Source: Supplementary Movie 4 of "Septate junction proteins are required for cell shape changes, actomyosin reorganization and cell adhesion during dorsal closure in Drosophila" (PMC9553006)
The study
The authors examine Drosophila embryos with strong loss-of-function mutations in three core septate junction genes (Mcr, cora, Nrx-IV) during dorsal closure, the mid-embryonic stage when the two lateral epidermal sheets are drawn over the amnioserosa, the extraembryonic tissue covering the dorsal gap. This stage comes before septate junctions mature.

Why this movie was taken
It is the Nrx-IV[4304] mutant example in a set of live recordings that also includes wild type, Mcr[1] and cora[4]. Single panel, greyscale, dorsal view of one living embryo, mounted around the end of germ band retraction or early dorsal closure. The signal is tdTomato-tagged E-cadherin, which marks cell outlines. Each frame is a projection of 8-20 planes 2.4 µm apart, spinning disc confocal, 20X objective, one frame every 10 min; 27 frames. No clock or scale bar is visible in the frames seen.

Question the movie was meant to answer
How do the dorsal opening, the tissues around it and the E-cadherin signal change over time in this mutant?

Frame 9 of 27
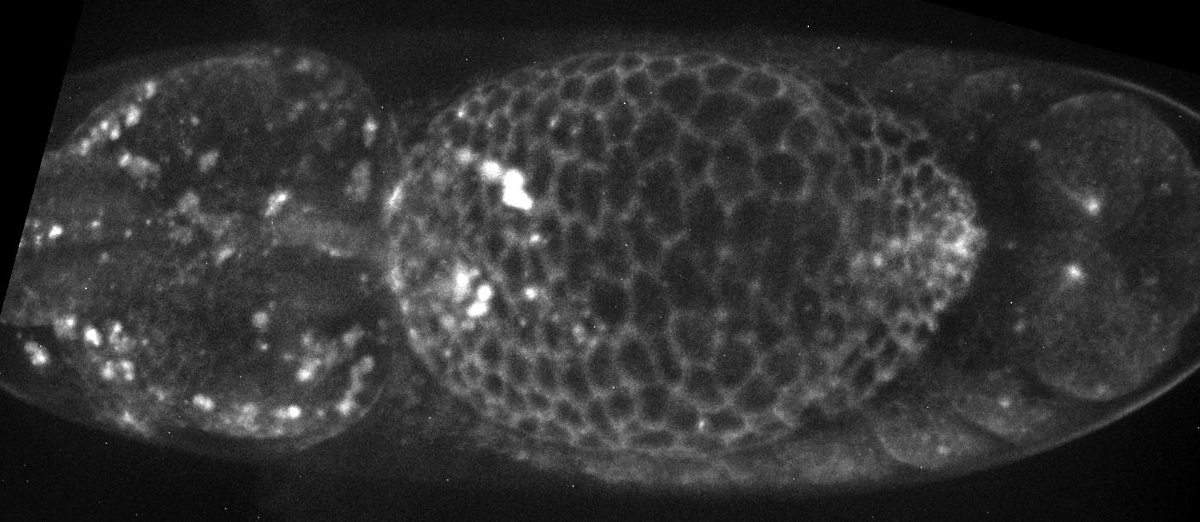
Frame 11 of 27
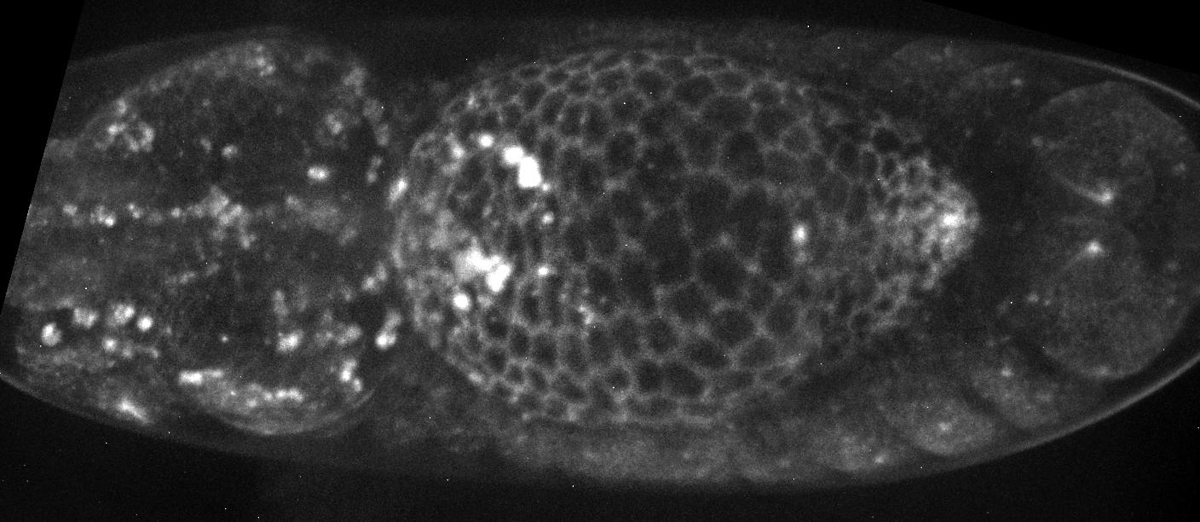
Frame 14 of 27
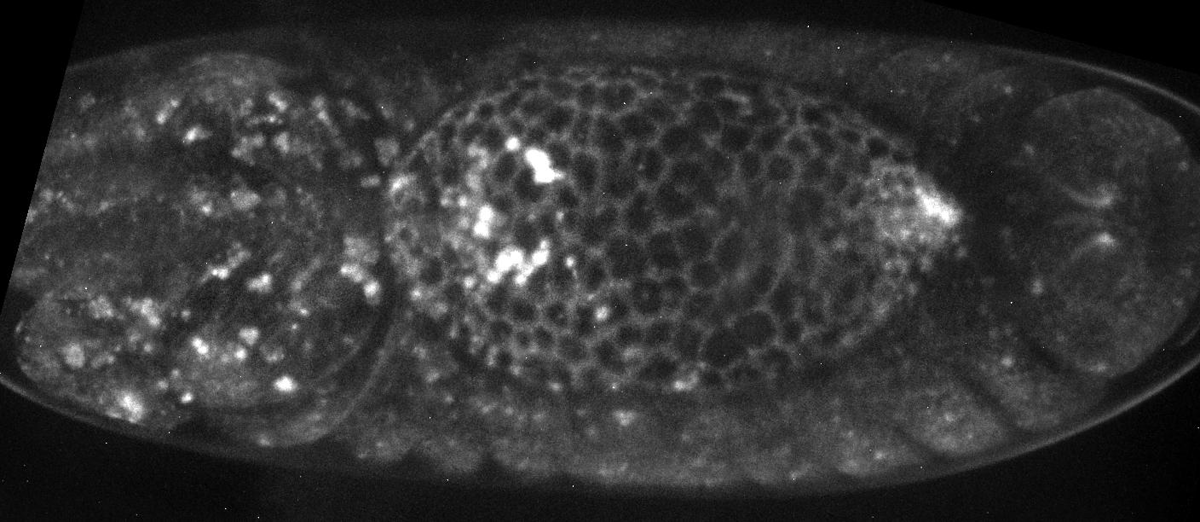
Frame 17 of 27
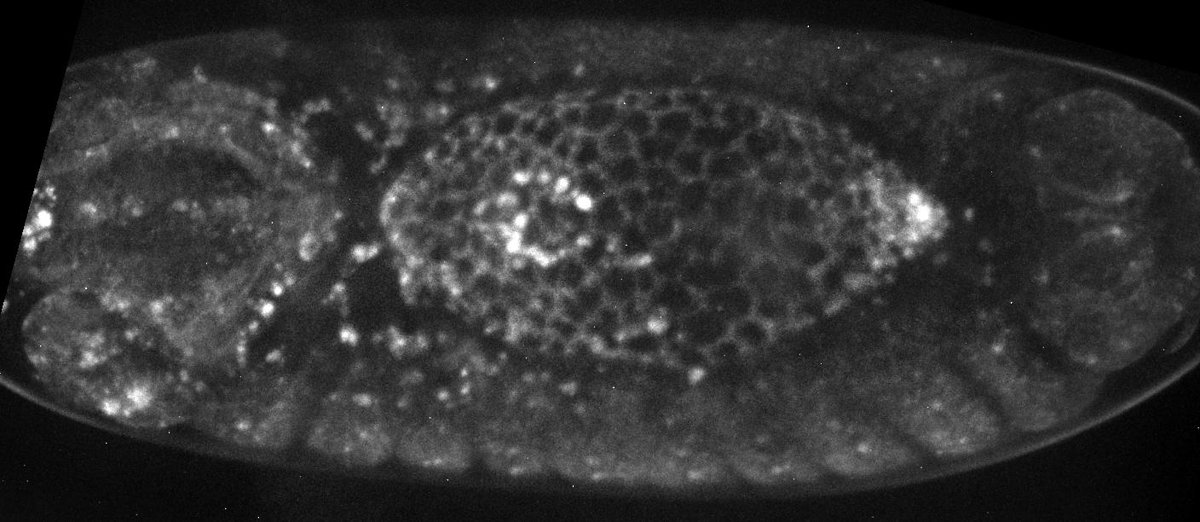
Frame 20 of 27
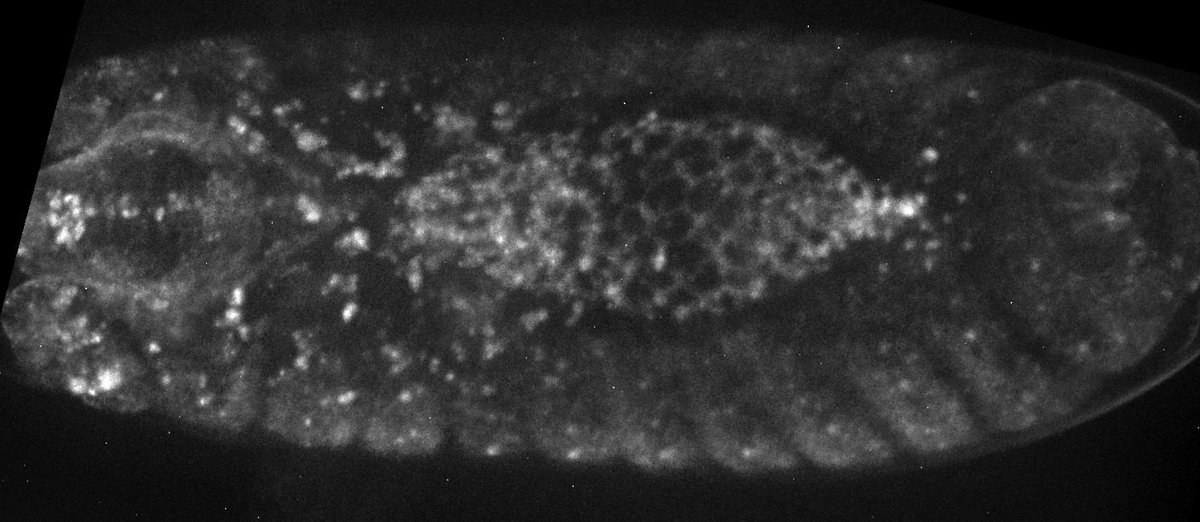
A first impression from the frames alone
The amnioserosa's border with the head fails while the sheet itself stays intact. Seen: the faint midline band linking head to amnioserosa fades over frames 10-14 and a crease sharpens at the head's rear margin. A dark gap then opens by frames 16-17, larger and more ragged at one anterior corner, where beaded strands span it. The amnioserosa network is still continuous, with a bright rim, and its front hardly moves. Inference: the weakest link is the interface between tissues, not junctions within the amnioserosa. The fading band comes before the gap, so the bond may weaken before it breaks. In normal closure this border carries load from both closure and head involution, so overload by abnormal head movement is an equal alternative to poor adhesion.

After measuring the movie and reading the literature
Known anterior tear may begin beside the head
In one mutant fly embryo a dark gap opens between the head and the front of the tissue covering the back, near where the authors later mark tears, but it is no darker than the same zone in a normal embryo, and the supposed early warning signs are normal too.

A limit first: one projected E-cadherin channel in one embryo cannot show whether tissue is broken or merely dim, nor why. Those tests cannot be run here.

During dorsal closure the lateral epidermis is drawn over the amnioserosa while the head begins to move inward. The first reader saw, in this Nrx-IV mutant, the border with the head fail while the sheet held.

A gap does open, in 1 of 1 Nrx-IV movies and at both anterior corners, over frames 15-17. Across the whole border zone the median brightness falls from 0.89 to 0.59 of the flank between frames 13 and 17, while wild type stays at 0.47-0.59. Up to 12% of boxes fall sharply into darkness, against at most 2% in wild type. The amnioserosa remains a continuous network, and its front stays put until about frame 19. A large dark area lined with puncta then grows at the same place.

Several measurements go against the stronger reading. The darkest part of the gap, 0.31, equals the darkest part of the same zone in wild type. The midline band fades in wild type too, from 0.98 to 0.15, so its fading is no sign of a weakening bond. Puncta chains like the 'beaded strands' also occur there in wild type. What differs is the abrupt opening and, by eye, a blunt front where wild type forms a point. Neither other mutant movie firmly repeats the gap: cora reaches only 5% in the scan, and Mcr is confounded by background jumps.

The paper already reports the main event: tears between epidermis and amnioserosa in 10 of 10 Nrx-IV embryos, more often in the anterior half, and none in wild type. Figure 5C appears to show this embryo, with stars at both anterior sides at 115 and 175 min. The 60 min panel, matching frame 16, has none. The authors favour reduced E-cadherin adhesion, having found no altered tension in central-region cuts.

My reading is that the gap is the onset of that published tear, about 55% likely. The chief rival, about 40%, is dim or folded epidermis exposed by a withdrawing head, torn only at about frame 20. Head-movement overload remains a possible contributor: head involution defects are frequent in these mutants, and the two processes are coupled in pbl. Nothing here separates it from weak adhesion. What is left as possibly new is only the starting place and order, in one embryo. Optical sections with a membrane marker, and laser cuts at the head border, would decide.

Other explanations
1. Dim epidermis or a fold below the projected planes, exposed as the head withdraws, with true tearing only at about frames 20-22: about 0.4. For: darkness equal to wild type, static front until 19, no star at 60 min. Against: abruptness, and continuity with the later dark area. The test (optical sections) cannot be run.
2. Overload by abnormal head movement as a contributing cause, compatible with either reading: about 0.35. For: the head margin withdraws while the front is static; head involution defects in these mutants; coupling of head involution and closure in pbl. Against: no altered tension in the paper's laser cuts, though these were in the central region. Untested at this border.
3. The fading band shows that the bond weakens before it breaks: under 0.05. The band fades in 1 of 1 wild type.
4. Exposure change, bleaching or splice: under 0.03.

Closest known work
Nearest: PMC9553006, the source (opened): same tear, apparently same embryo, same anterior bias and adhesion explanation. Left over: only the starting place beside the head and the order of events, in one embryo.
PMC4978892 (opened, passages): head involution defects highly penetrant in septate junction mutants; cuticles, no live tear.
PMC7642946 (opened, passages): the anterior end is normally rounded at the onset of closure; amnioserosa-epidermis tearing, and anterior-only canthus defects possibly secondary to head involution, in deficiency embryos.
PMC3140500 (opened, passages): head involution mechanically coupled with closure in pbl; different genotype.
PMC10803605 (opened, passages): amnioserosa detaches in hep and mys mutants, integrin route.
PMC3722180 (opened, passages): deficiency uncovering inx3 loses contacts within the amnioserosa, the contrasting failure.

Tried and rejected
Automatic amnioserosa segmentation failed in both movies. Front-shape offsets were too noisy and wild type front tracking jumped between frames, so the blunt versus pointed front rests on viewing, not measurement. Kymographs were used only qualitatively. The first broad-box darkness measure mixed different contents. Hand-placed boxes suggested an upper corner darker than wild type; the full border scan did not support that, and the claim is dropped. My first reading that cora4 repeats the gap was weakened by the same scan. Mcr values across its background jumps were rejected.

